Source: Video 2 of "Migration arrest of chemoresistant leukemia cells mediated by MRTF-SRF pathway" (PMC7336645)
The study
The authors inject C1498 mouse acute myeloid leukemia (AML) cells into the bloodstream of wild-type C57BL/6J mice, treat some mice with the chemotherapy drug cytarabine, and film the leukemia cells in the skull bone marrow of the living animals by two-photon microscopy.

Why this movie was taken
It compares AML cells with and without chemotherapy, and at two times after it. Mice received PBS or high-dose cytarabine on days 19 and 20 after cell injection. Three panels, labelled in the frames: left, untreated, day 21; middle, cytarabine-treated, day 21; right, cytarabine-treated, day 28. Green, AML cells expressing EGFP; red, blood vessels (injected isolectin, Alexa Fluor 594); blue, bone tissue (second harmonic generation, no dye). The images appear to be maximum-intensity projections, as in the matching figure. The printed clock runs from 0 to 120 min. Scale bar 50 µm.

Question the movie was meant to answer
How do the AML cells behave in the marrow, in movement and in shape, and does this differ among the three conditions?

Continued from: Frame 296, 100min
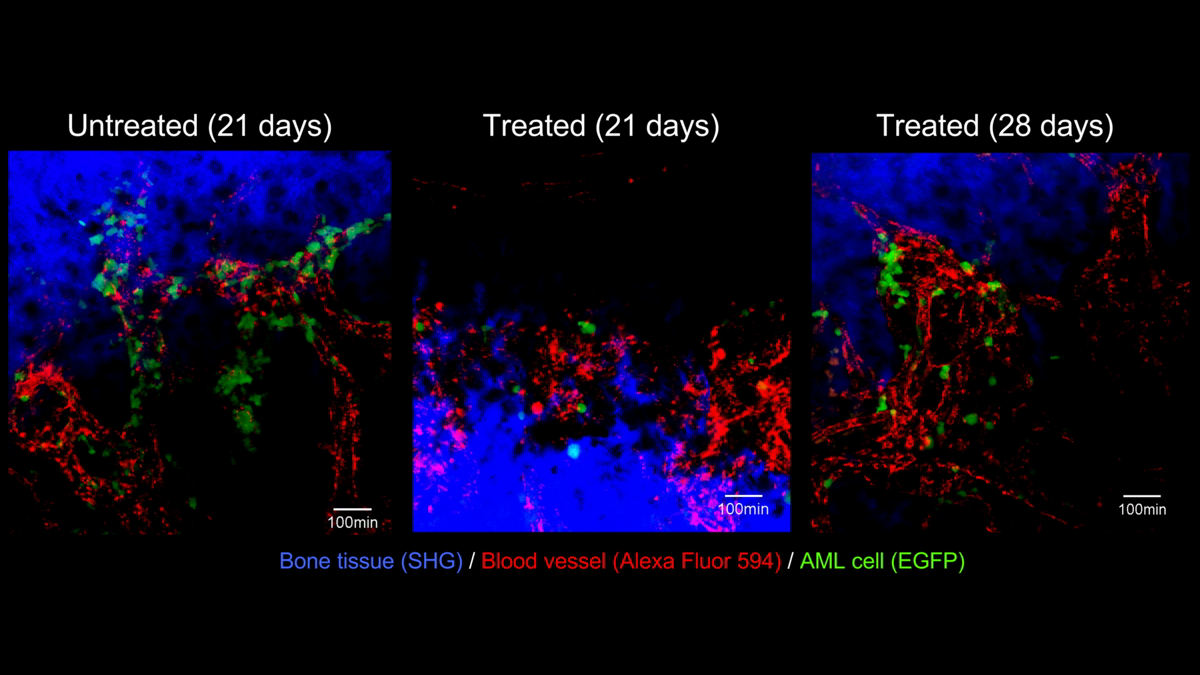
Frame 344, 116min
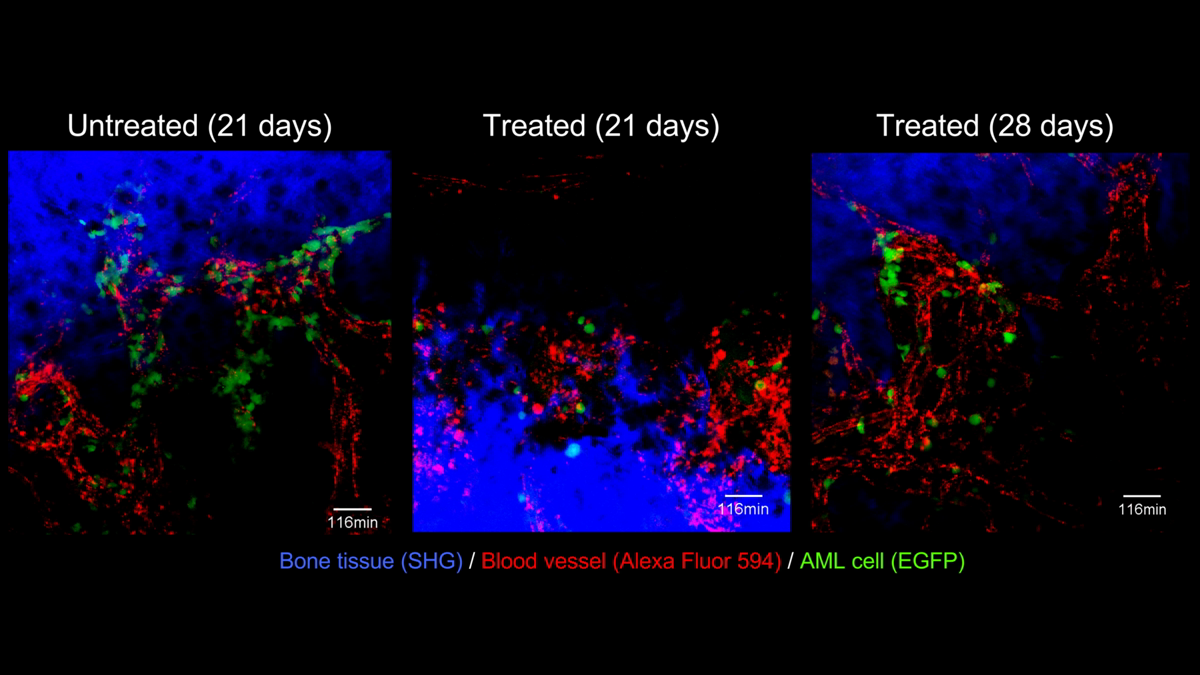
One day after cytarabine, most surviving AML cells stay fixed, and the missing round cell of the vessel-side pair does not return. Near the upper cell of that pair, the attached small companion stretches at about 104-108 min and then stands apart as a small rounded cell, so this is the earlier migrant still changing shape rather than the lost cell coming back. Lower down, a round EGFP-positive cell overlaps stronger isolectin signal from about 106 min. A similar overlap was present in the first minutes, so fluctuating contact with labelled material or overlap in depth is as likely as uptake by a phagocyte. In the denser vessel area, further EGFP-positive cells and a diffuse EGFP haze appear at 112-114 min as the bone signal rises slightly, which suggests a small depth change more than sudden arrival. The isolectin-positive body and the bone-side survivor hold their places.

Eight days after treatment, the bone-edge column opens into more distinct cells. The cell that was edging between the vessels crawls on toward the far margin, covering nearly 30 µm in 16 min, about 1.7 µm per minute, and changes from stretched to compact by 116 min. Its continuous path is clear evidence of recovered motility.

Untreated AML cells keep regrouping: the arm within bone becomes scattered, then blockier, while the vessel-side cord persists. The vessels or stroma probably retain the population without fixing individual cells.

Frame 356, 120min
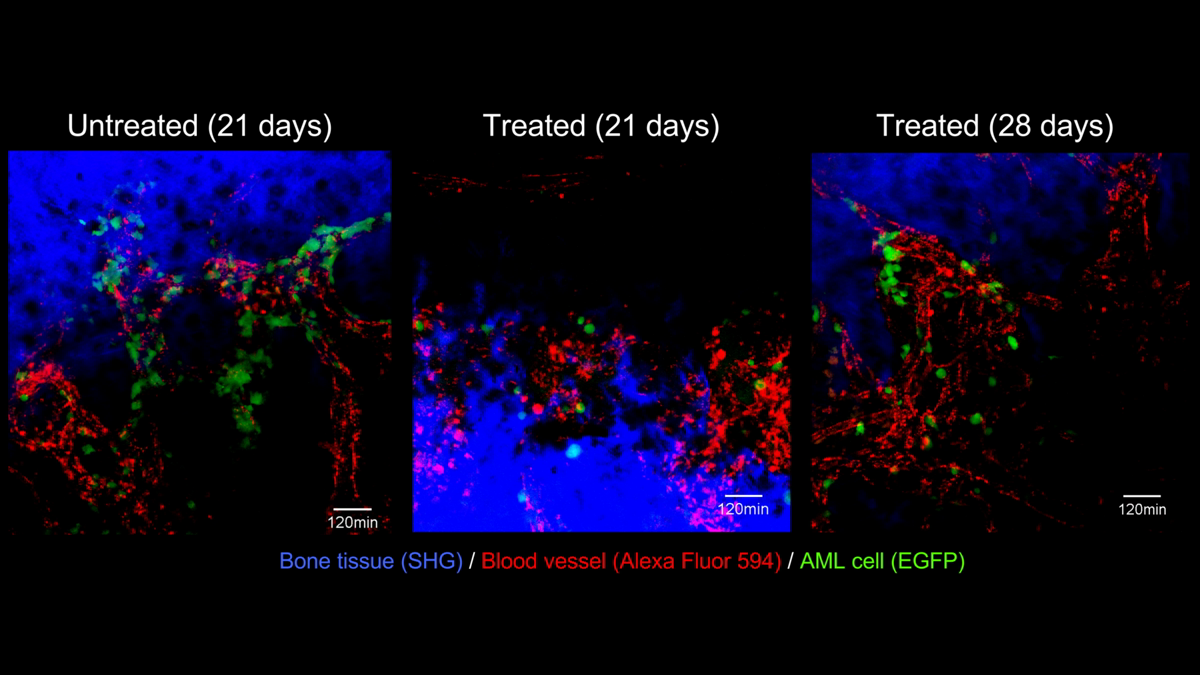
Untreated AML cells are still remodelling within minutes as the movie ends. In the arm within bone, an upright, elongated group gathers by 118 min into a broad mass, which then puts out rounded lobes toward the bone by 120 min. Just below, cells beside the vessel stretch into slanted profiles. The bone cavities hold still, so cortical contraction and protrusion against neighbours probably drive this.

One day after cytarabine, survivors keep their places and rounded outlines, and the cell overlapping isolectin signal is unchanged. Eight days after treatment, cells in the bone-edge column shift contacts slightly, and the bright far-margin cell moves by less than its own diameter.

Over two hours, then, AML motility and shape change look suppressed in most cells soon after treatment, though one survivor crawled and a few deformed or vanished, and they are widespread again a week later. The later cells need not be recovered survivors; they may be descendants of a few. Single fields, projection and no viability marker leave that open.

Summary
AML cells live among marrow sinusoids and bone, where, in other work, chemokine and adhesion cues retain cells while actin-driven contraction and protrusion let them crawl. Untreated cells form crowded cords along the vessels. Within minutes they change outline and neighbours, and by 22 min the cords have regrouped. By about 36 min more cells fill the arm within bone, and at 120 min the cords persist with different arrangements. The population is retained while its members keep moving.

One day after cytarabine, few EGFP-positive cells remain, consistent with killing of cycling cells. Most are rounded and stay within a few micrometres from 0 to 120 min. There are exceptions: one small irregular cell crawls about 30 µm between 44 and 64 min to touch a round survivor, a vessel-side cell breaks up and fades from about 16 min, another stretches at 34-46 min and is almost gone by 70 min, and a still, round one vanishes between 94 and 98 min. Eight days after treatment, cells are more numerous in the field and rearrange around the vessels. A clump on the far margin gathers by 30 min and is largely gone by 70 min, the bone-edge cluster compacts, lengthens and opens again, and one cell crawls to the far margin from 92 to 120 min. Regrowth with recovered motility probably explains this.

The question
The movie answers partly. Untreated cells are irregular and restless, moving mainly within cords (0, 22, 36 and 120 min). One day after cytarabine, cells are sparse, mostly round and nearly stationary, with one clear migrant. Eight days after, shape change and regrouping are widespread again (22, 54, 100 and 120 min). Over ten-minute steps in the first 30 minutes, the EGFP pattern changes most on day 28, less in untreated marrow and least one day after treatment, although the vessel pattern is about equally stable in all three. That places day-28 cells with untreated cells, perhaps above them, but crowding hides individual untreated tracks and each condition is one field. The tissue does not drift sideways; on day 28, however, bone, vessel and EGFP signals all fall to about half, so late disappearances there are less certain. In a different mouse AML model, cells surviving chemotherapy were also less migratory than cells seeding the marrow [PMC6446728]. Without an untreated day-28 field, recovery and disease stage cannot be separated.

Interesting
1. On day 28, the far-margin clump disperses while the bone-edge cluster lasts. Local adhesion or chemokine supply may differ; confidence is low to moderate, because depth shifts contribute. CXCR4 blockade did not change AML cell speed in another model [PMC6446728], so adhesion is the better first suspect. Three-dimensional tracking before and after blocking VLA-4, with CXCR4 blockade for comparison, would test it.

2. One day after cytarabine, a round survivor beside the vessels stays still for over 90 min, then disappears within about 4 min while its neighbours persist. It may have detached into a vessel, lysed or been taken up by a phagocyte. I am confident of the loss from view and not of its cause. Rounded isolectin-positive bodies lie in the area, and another survivor overlaps isolectin signal on and off, strongest in the first minutes and after 106 min, so that overlap is weak evidence of uptake. A macrophage reporter with a death marker, viewed in single optical sections, would separate these.

3. The brightest day-21 treated cell overlaps bone signal and only wobbles in place. It might be a survivor lodged against bone, a dead cell or autofluorescent material, so it is weak evidence for arrest. I am confident of its stillness, not its identity. Spectral imaging, a viability dye and re-imaging the same site on day 28 would show whether it is alive and seeds regrowth.

